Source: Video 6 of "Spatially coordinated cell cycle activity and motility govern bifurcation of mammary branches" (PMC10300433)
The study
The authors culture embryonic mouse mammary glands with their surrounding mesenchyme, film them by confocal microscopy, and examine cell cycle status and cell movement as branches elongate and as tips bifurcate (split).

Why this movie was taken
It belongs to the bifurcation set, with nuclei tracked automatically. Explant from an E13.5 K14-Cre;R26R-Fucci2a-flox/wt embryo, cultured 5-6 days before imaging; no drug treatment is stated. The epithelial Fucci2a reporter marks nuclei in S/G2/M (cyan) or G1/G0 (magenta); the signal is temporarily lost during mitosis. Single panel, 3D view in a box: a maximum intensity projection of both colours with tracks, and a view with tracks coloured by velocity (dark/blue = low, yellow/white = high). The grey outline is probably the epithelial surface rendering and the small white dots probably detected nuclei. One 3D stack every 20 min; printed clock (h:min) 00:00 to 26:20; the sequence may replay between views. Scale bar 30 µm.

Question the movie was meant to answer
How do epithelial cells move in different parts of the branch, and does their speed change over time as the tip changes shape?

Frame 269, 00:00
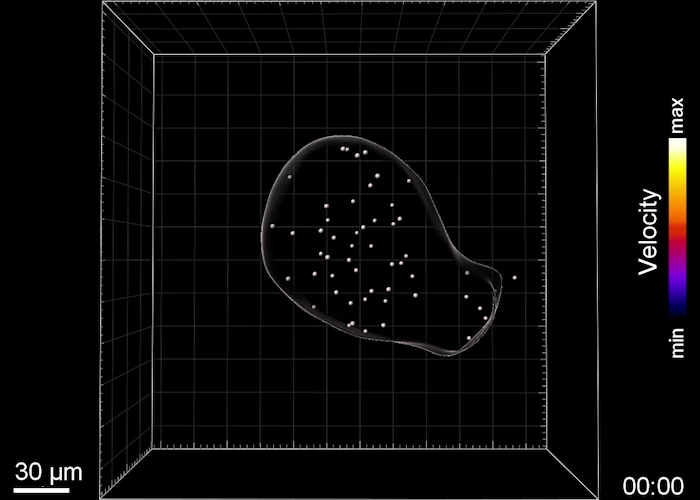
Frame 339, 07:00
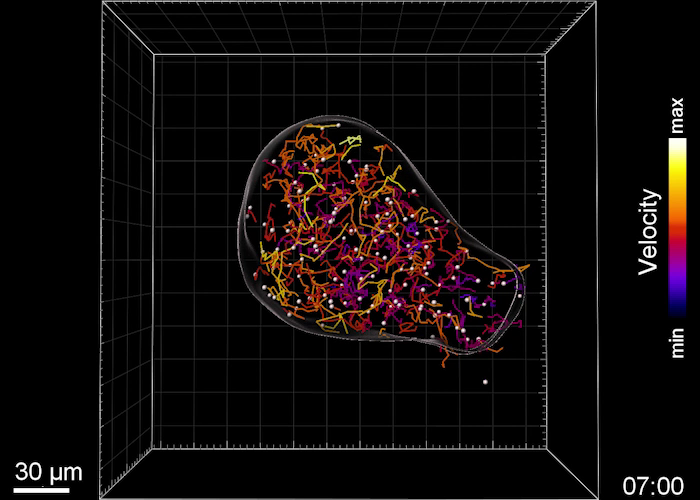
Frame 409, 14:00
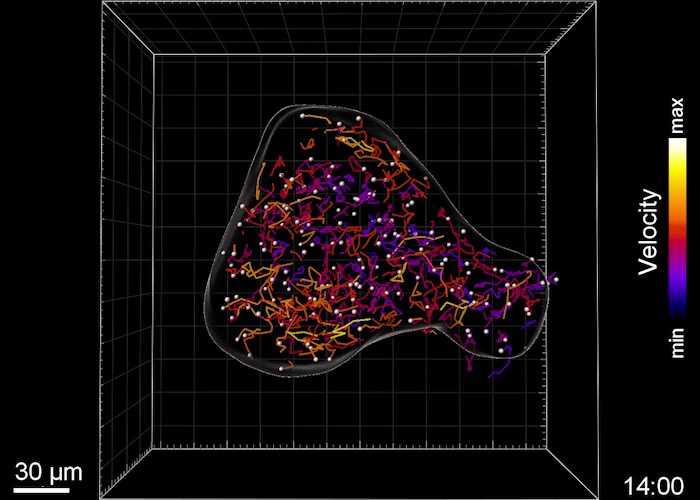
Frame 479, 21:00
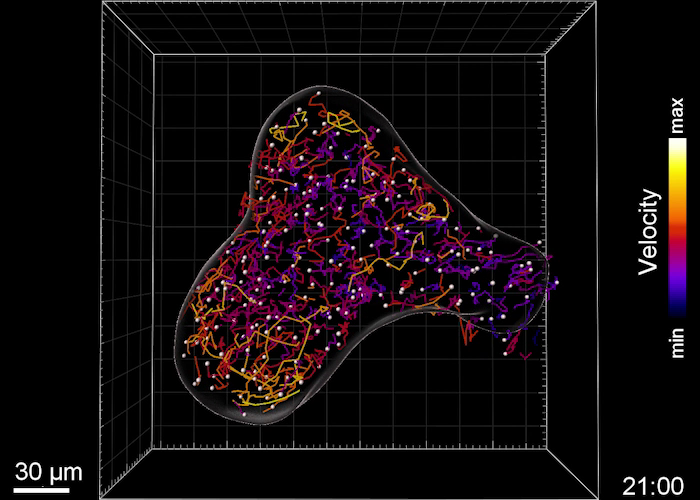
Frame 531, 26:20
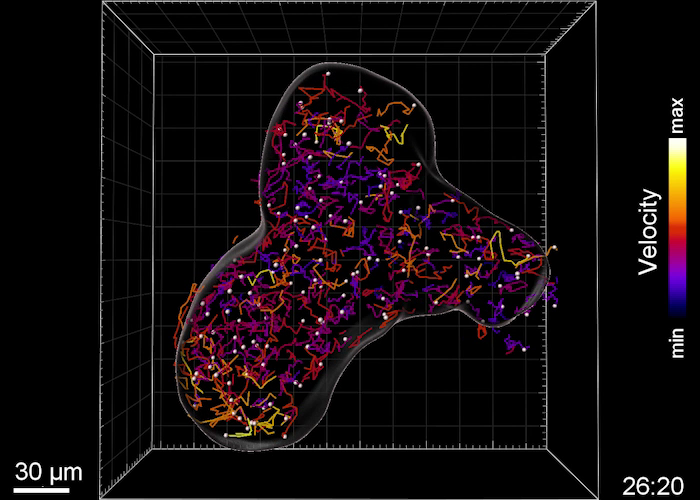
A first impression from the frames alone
A slow core present before the split becomes the waist of the smaller daughter. Frames: slow average-speed paths spread through the bulb's core from about 10:20 and are clear by 14:00, before the front cleft at about 15:20-16:00. By 24:40-26:20 a compact slow band crosses the base of the upper daughter, where slow paths already lay, while the bulb extends beyond it. Inference: an internal low-mobility zone may prefigure the new neck, with each daughter growing out from it, so the pattern would start inside the tip and not at the cleft surface. Each track carries one average and depths overlap, so it is unproven that the same cells or place persist.

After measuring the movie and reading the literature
Slow tip core before the split, not waist-specific
In one filmed mouse mammary branch tip, cells in the middle of the swollen tip moved more slowly than cells at its rim before the tip visibly split, and the slow area became the whole fork rather than a special neck for one new branch.

First, the limits: this is one bifurcating tip, seen in projection, and the one elongating control does not cleanly separate. No other tracked bifurcation movie exists.

As a mammary tip widens to split, where does movement first drop? The first reader saw a slow core before the split and proposed that it becomes the neck of the smaller daughter. The first half is likely in this tip; the second fails.

Decoded track colours show a slow area continuous with the duct entering the bulb by about 9-11 h and forming a focus by 14:00. The front indents about 3 µm at 15 h and 7 µm at 16 h. Because each colour averages a whole track, I relinked the nuclei. Of tracks lying wholly within 8-15.3 h, 24 of 27 core tracks are slower than the rim median (8.2 vs 10.1 µm/h, p=0.007), and the depth effect survives control for distance from the neck. Up to 7.3 h there is no difference. Windows ending at 12.7 or 14 h and starting at 8 h are not significant, although 5-12.7 h is (23 of 26), so the exact onset is unknown. An isolated-nucleus control keeps the direction but is mostly non-significant.

The slow area is not one daughter's waist. Both daughter bases are equally slow after the split and the triangle between them is about as slow or slower. The final waist place is reliably slow only from 12.7-15.3 h, and only 10 relinked tracks span 16-20 h. The slow focus is poorer in S/G2/M signal at all 11 times measured, as the paper's early cell-cycle drop would predict. Whether that causes the slowing, or the slowing places the cleft, is untested.

In the elongating tip there is no core-rim difference in the front 60 µm, but a smaller one appears over 90 µm (residual 9.4 vs 10.9, p=0.009). A plain distance-from-front gradient in a wider bulb therefore stays a strong rival.

The paper reports slow fork cells from this movie but says they slow once the cleft is established; its 10-tip landmark test finds no slowing near the future cleft during widening, which counts against generality. Its Fig. 5K widening panel nevertheless shows slow tracks in the middle. Neumann et al. found a slow cleft zone in organoids that cells enter and leave, favouring a local environment over fixed cells.

Verdict: a known slow branch point, with a modest one-tip lead that it begins inside the tip before the surface folds. Separating inner from surface cells in the authors' 10 tracked tips would decide it.

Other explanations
1. Ordinary distance-from-front gradient made visible by a wider bulb; interior cells are simply farther from the active front. For: Video 5 shows speed falling with distance from the front (rho -0.27) and a core-rim difference over 0-90 µm (12.7 vs 13.7, p=0.03; residual p=0.009); paper Fig. 5E. Against: no core-rim difference in its front 0-40 or 0-60 µm (residual p=0.2 and 0.47, core only >12-16 µm deep, so not depth-matched); its slow colours lie in the duct; in Video 6 the depth effect survives neck-distance control, which is not the same as front-distance control. About 35%, and it can be true together with the best explanation.

2. Whole-track averaging antedates the slowing. For: colours are track means. Against: tracks completed before the cleft differ. About 10% as the main cause; it may explain part of the earliest colour change.

3. Tracking/projection artefact in the crowded core (short-link bias; different step caps of 8 and 9.3 µm for the two nuclear colours). For: isolated-dot test underpowered and mostly non-significant. Against: direction kept in every speed bin and the authors' 3D-track colours differ more strongly. About 15%.

4. A prefigured neck of the smaller daughter (first reader). For: the 14 h focus carried on mean flow overlaps the final focus for 50% of points vs 22% of bulb points. Against: the 12 h focus overlaps 9% vs 27%; the lower base is equally slow; the focus jumps near 22 h. About 10%.

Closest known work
PMC10300433 (source, opened): same tissue and movie. Same: slow branch point; cell-cycle repression before the cleft. Differs: slowing is stated to follow cleft formation and is measured by distance to a cleft landmark.

PMC10112963 (Neumann et al. 2023, opened; nearest outside paper): mammary organoids, cleft cells 7.42, stalk 6.79, branch 8.79 µm/h; 16 cells slowed on entering the cleft region and recovered on leaving; bud flattening precedes clefting. Same: a slow fork zone like the stalk. Differs: the passages read do not describe an interior zone before the cleft.

What is left as new: only the order and place, slow core first, in one tip.

PMC4760680 and PMC11805742: search abstracts only, not opened; related branching cell movement.

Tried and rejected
Rejected: a special slow waist of the smaller daughter (both bases equal). Not shown: a same-cell core (too few long tracks; advection mixed). Dropped from my earlier draft: an onset '3-8 h before' the cleft, because 8-12.7 h and 8-14 h windows alone are not significant, and the statement that Video 5 separates the cases, because its front 90 µm shows a smaller core-rim difference. Checked: repeated frames (80 unique volumes), static box ticks removed, tissue displacement subtracted, isolated-dot control (underpowered), neck-distance control, and positive controls (relinked speed correlates with printed colour, rho 0.24; Video 5 speed falls with front distance, rho -0.27). Large values in the automated cleft series are outline failures. One mask script failed and was rerun.

